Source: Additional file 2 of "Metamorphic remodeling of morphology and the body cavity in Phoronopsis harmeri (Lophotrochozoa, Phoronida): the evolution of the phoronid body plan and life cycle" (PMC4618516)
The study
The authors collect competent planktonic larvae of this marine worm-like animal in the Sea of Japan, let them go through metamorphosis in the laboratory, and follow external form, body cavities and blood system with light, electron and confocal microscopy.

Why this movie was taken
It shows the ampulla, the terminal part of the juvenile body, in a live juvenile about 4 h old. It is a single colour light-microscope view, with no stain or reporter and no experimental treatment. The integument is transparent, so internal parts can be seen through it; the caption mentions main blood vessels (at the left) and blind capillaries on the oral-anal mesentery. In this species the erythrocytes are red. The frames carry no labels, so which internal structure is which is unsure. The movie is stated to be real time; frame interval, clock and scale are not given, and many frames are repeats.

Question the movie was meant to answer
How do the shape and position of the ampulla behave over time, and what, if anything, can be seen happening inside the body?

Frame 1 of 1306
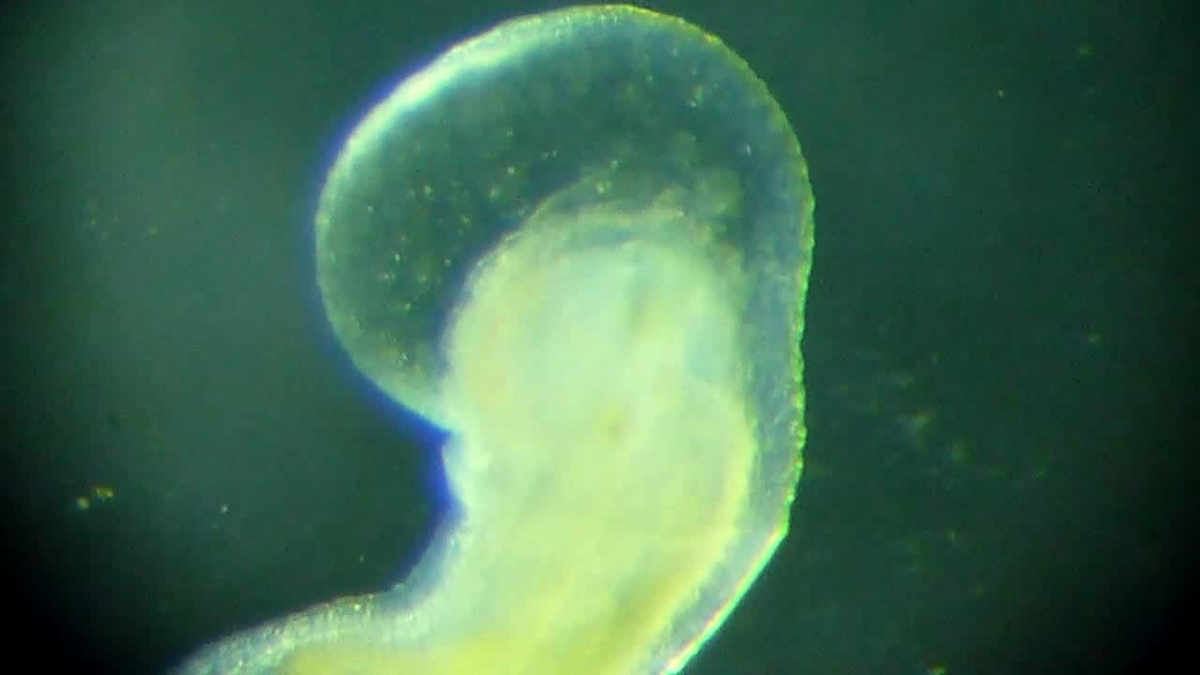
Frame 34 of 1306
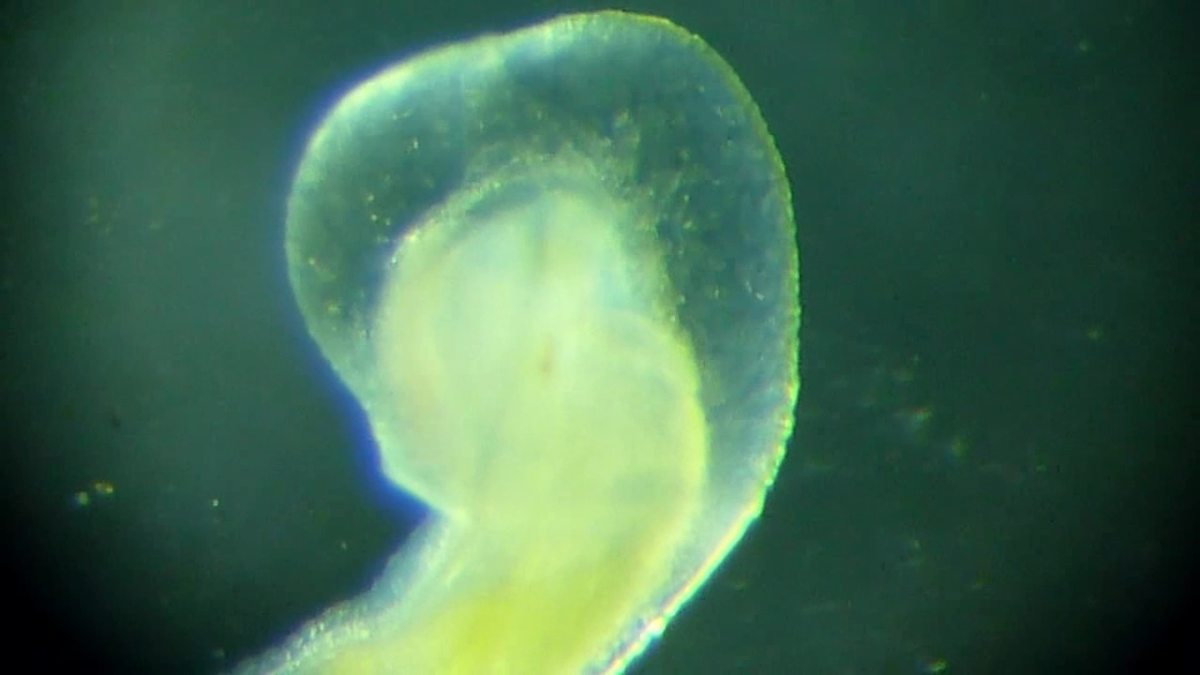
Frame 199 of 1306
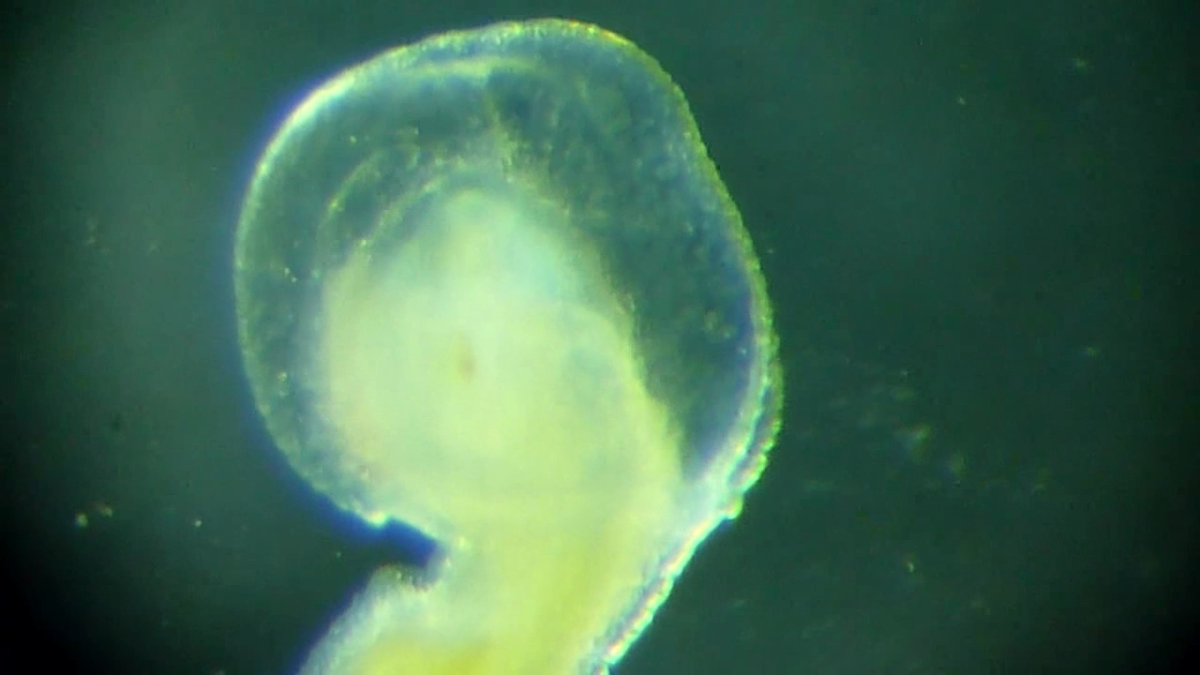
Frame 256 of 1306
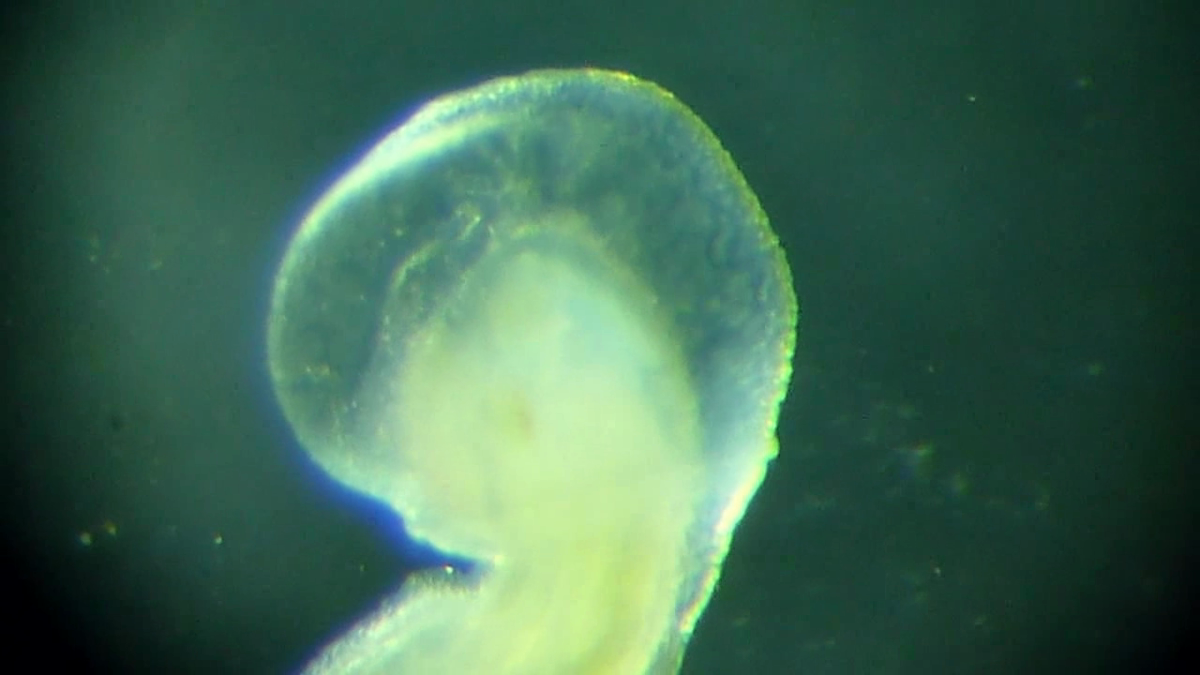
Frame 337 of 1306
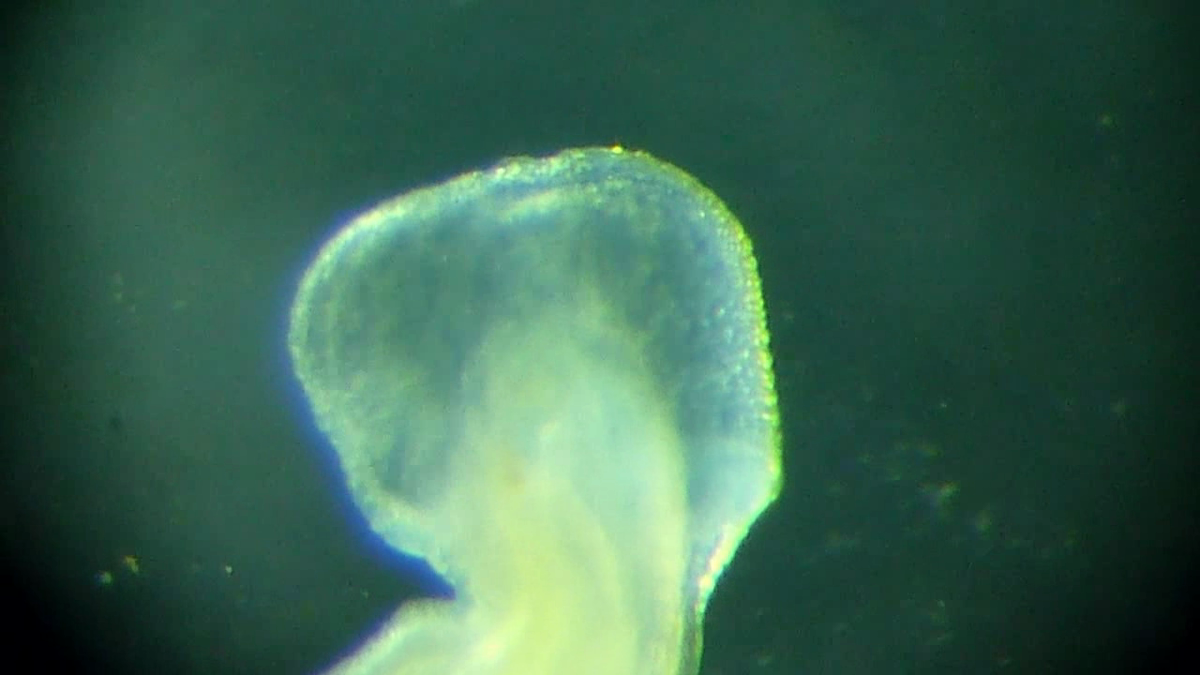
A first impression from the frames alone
A structure on the gut front beats about every 60 frames, independently of body-wall movement. The arch collapses near frames 29, 84, 146, 207 and 262 and refills near 54, 110, 170 and 231. Meanwhile the wall reshapes slowly and the gut reverses direction, which a passive fold would be unlikely to time so evenly. A contractile vessel or a haemal sinus around the gut is the best reading (inference; phoronids are known to have contractile vessels and blood spaces around the stomach). The background does not mention autonomous beating at about 4 h. It would add a local pump to circulation driven by coelomic fluid. The contents are not resolved, and the interval in seconds is unknown.

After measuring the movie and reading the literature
A gut-side blood vessel pulses in young worms
In one four-hour-old juvenile phoronid worm, a thin-walled structure on the gut, most likely a main blood vessel, swelled and collapsed about every 60 video frames for four cycles; the authors' own caption already describes such vessel movements.

What could not be tested comes first. This is one juvenile, about four cycles, with no muscle block, no vessel label and no known frame rate. Whether the structure beats by itself, or pumps blood, is therefore not shown.

The movement is real. After registering frames 1-283 on the brown gut spot, kymographs show a thin bright wall that lifts about 40 px off the gut, stays up for 25-30 frames and drops back. Five collapses fall near frames 25, 85, 148, 208-211 and 256, and four refills near 53, 109, 172 and 230. Autocorrelation peaks at 60 and 123 frames. The last interval is shorter, and gut and focus shift then. The gut edge below moves only about 2 px at this period, and other parts of the outline show no beat. Drift and repeated frames do not explain it.

"Independently of body-wall movement" is weaker. Dominant periods of wall radius and gut speed differ from the beat. With lags allowed, however, the arch correlates at 0.50-0.64 with gut and wall signals. These values do not exceed phase-randomised surrogates (p 0.21-0.75), so coupling is neither shown nor excluded. In three of four refills the rise comes later down the left side, by about 6-15 frames; in the first it is clear in one of three bands. Collapse does not show this, and a tapered pouch could mimic it. No beat train is visible late in the movie, and the second movie cannot resolve the structure.

The best explanation is a contracting main blood vessel. That identity is inferred, but the legend of this very file says that peristaltic movements of the main blood vessels can be seen at the left, with movements of blind capillaries. An earlier paper on the species reports regular contractions of the muscular larval dorsal vessel, which the juvenile inherits. Beating at this age is thus expected. The pocket is slightly redder when full, but gut light could do that too, and no red cells are resolved.

The paper's text credits movements of body, gut and coelomic fluid with pumping the red cells. A separate vessel pump would add to this, yet remains untested. The figures viewed show vessel positions, not beating.

Conclusion: a correct observation, well timed by the first reader, of something the authors already name. What is left is a rate in frames from one animal.

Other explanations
1. Blind capillaries or pouches on the oral-anal mesentery (~8%; also named in the caption). For: near the gut tip, where Figs. 2d and 10b draw them. Against: a broad arch on the left gut edge, the side where the caption puts the main vessels.
2. Passive fold or pouch moved by coelomic fluid, gut or wall (~6%). For: the text says such movements pump erythrocytes; lagged correlations up to 0.64; Fig. 9b shows loose metacoel lining floating in the coelom at 4 h, though in the anterior body. Against: correlations do not beat surrogates; gut edge moves ~2 px against ~40 px; dominant wall and gut-speed periods differ.
3. Gut peristalsis itself (<1%). Against: the gut edge stays in place under the ridge.
4. Registration, focus or repeat-frame artefact (<1% for frames 40-235). Against: local motion over a nearly flat gut edge.

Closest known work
Nearest: PMC4618516 (source, opened): same movie, the vessel peristalsis named in the legend. Left as new: only a rate in frames and a comparison with gut and wall motion in one animal.
PMC3658900 (opened): same species, larval dorsal vessel with "regular contractions", muscular wall, inherited by the juvenile; differs in stage, no juvenile timing in the passages read.
PMC4026883 (opened by keyword): vessel muscles are inherited from the larva; beating not found in the passages returned.

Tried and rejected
Dynamic-programming ridge tracking jumped to false ridges, so transition times were used. Gap-brightness phase changes meaning with angle and was not used above 55 deg. Every-other-frame duplication test: no alternation, so frame rate not recoverable. Lagged coupling against surrogates: inconclusive, weakening the word "independently". Per-event travel: 3 of 4 refills, not collapse. Pocket colour: confounded by gut scatter. Additional file 1: unresolved. Late segment: no train. Searches 12, 13, 16, 17, 20, 21, 30 gave no closer report; older phoronid monographs did not appear in them.

